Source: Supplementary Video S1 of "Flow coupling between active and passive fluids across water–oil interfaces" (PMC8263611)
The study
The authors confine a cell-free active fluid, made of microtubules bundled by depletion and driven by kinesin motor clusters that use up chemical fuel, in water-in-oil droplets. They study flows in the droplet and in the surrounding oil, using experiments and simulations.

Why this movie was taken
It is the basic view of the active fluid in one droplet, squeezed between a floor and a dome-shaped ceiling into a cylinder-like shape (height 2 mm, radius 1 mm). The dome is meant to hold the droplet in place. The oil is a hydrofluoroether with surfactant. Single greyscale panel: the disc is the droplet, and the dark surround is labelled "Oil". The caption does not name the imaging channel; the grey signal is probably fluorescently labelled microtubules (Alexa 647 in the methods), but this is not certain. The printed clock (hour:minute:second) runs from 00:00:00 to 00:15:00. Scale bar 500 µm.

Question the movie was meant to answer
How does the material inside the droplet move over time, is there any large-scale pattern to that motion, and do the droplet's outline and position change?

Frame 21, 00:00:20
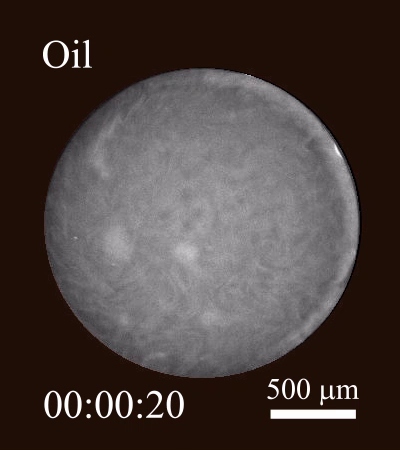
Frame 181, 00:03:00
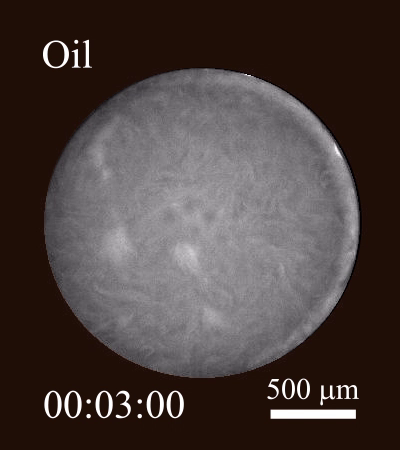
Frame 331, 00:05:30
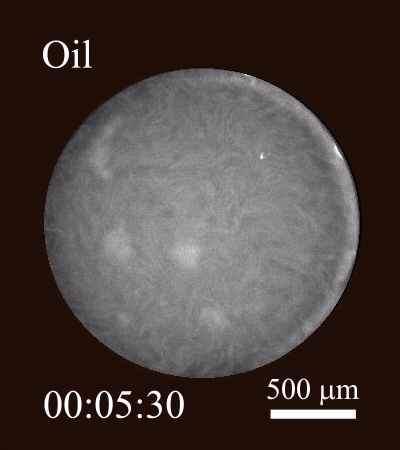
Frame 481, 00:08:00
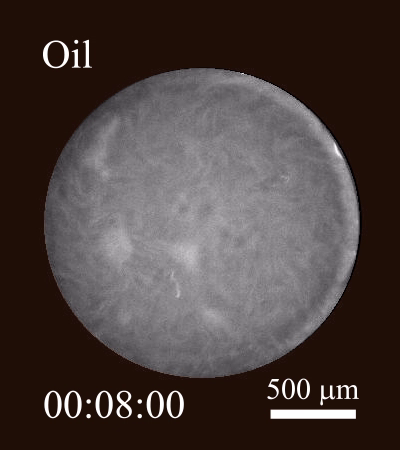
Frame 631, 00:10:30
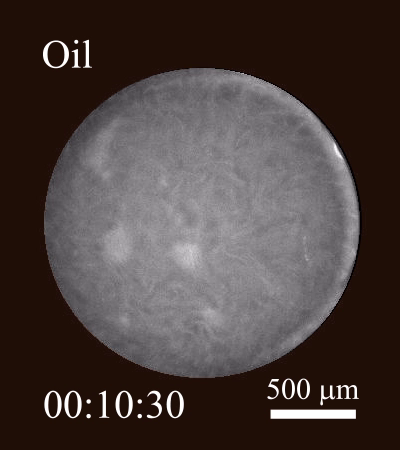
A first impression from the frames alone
Inner flow stops and restarts, and its slow centre wanders, while the outer ring keeps turning steadily. Seen: the inner fluid nearly stops around 00:40-02:30 and 08:20-10:20 and quickens around 04:00-04:30, while the outer ring stays near 7-9 µm/s. Around 13:00-13:30 the stagnant centre lies about 300 µm to the right. A fibre crossing it stalls, loops and rejoins the clockwise stream by 14:12. Fuel loss or global motor slowing should affect both zones, so the core probably has its own dynamics. Inference: the vortex may precess or shed mass vertically, or the core may alternate between ordered and disordered bundling. The background asks about a large-scale pattern but does not describe this intermittency. One limit is that the image projects through up to 2 mm of depth, so a 'stopped' core could be opposing flows at different heights that cancel.

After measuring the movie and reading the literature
Swirl's middle loses net rotation, keeps moving
In one active-fluid droplet the outer fluid circles steadily on average while net rotation about the midpoint fades and returns, but the middle never really stops: its fluid keeps moving in directions that largely cancel.

Tests that could not be run: depth-resolved flow, a full random-eddy surrogate, and vortex-centre tracking in the other movies. The cause is therefore untested; what follows separates what was seen from what is inferred.

A droplet packed with motor-driven microtubules swirls clockwise. The first reader saw the inner fluid stop and restart while the outer fluid kept turning. For net rotation about the midpoint this holds: the 200-400 µm zone falls below 2 µm/s in 10 of 45 bins, and in 9 of those 10 the outer ring still averages 7.3 µm/s or more. Independent halves of the frames agree (r = 0.98), known rotations are recovered, and fixed haze was subtracted.

The fluid itself does not stop. In the low bins it moves at 5.25 µm/s against 6.81 otherwise, a 23% fall. The ring is steady only on average: its quadrants swing between about 3 and 12 µm/s, and local fluctuations are similar in ring and core. The vortex centre is far off-axis in 9 of 10 low bins, but also in 16 of 35 others. Measured about the moving centre, rotation varies less (6.6 ± 1.4 µm/s), yet it too drops in the low bins, so wandering is not the whole story. One fibre stalls right of the midpoint at 13:30 and then joins the clockwise stream. No regular orbit is seen, though 15 min covers under two turnovers.

None of three other movies shows a full stop and restart. Two of three show an unsteady core inside a steady ring; in one, the core reversed in 8 of 12 bins. Among segments without circulation, only one of three clearly shows the contrast.

I infer that chaotic active eddies ride on a persistent circulation that is weak at the midpoint (about 65%). Against this, the ring average is steadier than area averaging predicts, which leaves room for a wall-held circulation with a separately varying core (about 15%). Cancelling flows at different depths remain possible (about 10%). A wandering vortex and mean flow plus eddies could not be told apart.

The source paper shows almost no mean rotation at the centre and a wobbling circulation measure, and says slow net flow means cancelling chaotic flow. In the parts opened (Figs 1, 3, 4, 6, 8, Fig S6) it does not follow core and ring separately over time. The bacterial case is periodic and involves the whole vortex. The finding is real in one droplet, and largely expected.

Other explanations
1. A circulation held near the wall with a separately varying core (about 15%). For: ring-core correlation only 0.28; ring steadier than averaging predicts; core reversal in S4; contrast clear in 1 of 3 non-circulating segments. Against: similar local fluctuation; core and 400-560 µm band r = 0.83, so no sharp core boundary.
2. Opposing flows at different heights, or vertical exchange, as main cause (about 10%). Untested, no depth data. Against only weakly: one fibre's horizontal stall and turn; tracer beads also show an unsteady core.
3. Regular precession (about 5%). For: the centre moves. Against: angles cluster and jump; no clear period, but 15 min covers under two ring turnovers (about 8.5 min, computed), so a slow period is not excluded.
4. Artefact: haze, codec, motor slowing (about 1%). Against: background subtraction, split-half, synthetic rotation, flat brightness.
Remainder (about 4%): other.

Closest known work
Nearest opened: PMC8263611, the source: same droplets; weak mean rotation at the centre, wobbling COP, cancellation of chaotic flows. Left as new: only the time course by radius (core loses net rotation in 10 of 45 bins while the ring average continues), in one droplet.
PMC11929451 (opened, passages): bacteria in wells of about 45-50 µm radius; steady vortex, then periodic reversals, four-vortex pulsations, turbulence. Differs: whole-vortex and periodic, polar swimmers.
PMC10133263 (opened, passages): microtubule-kinesin vortex in 10-100 µm droplets; nothing on core intermittency in passages read.
PMC8452819: abstract only. Wu 2017 and Opathalage 2019: cited, not opened, so prior report of an unsteady core there is not excluded.

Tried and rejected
PIV with 4 s lag: peaks 0.24, ring 5.1 µm/s against 8.0 at 2 s, so absolute speeds depend on lag; the core/ring order is unchanged. Drift of the inner disc as cause of low spin: r = -0.09. Periodicity: not found in 15 min. Core-ring lag: -0.39 at -100 s over 45 bins, not trusted. Rotation-scrambled surrogate coded but never evaluated; one sign-flip surrogate only. S3 PIV too weak to count. Withdrawn from my first version: that the thin-oil droplet shows the contrast to be generic; only 1 of 3 non-circulating segments clearly shows it.

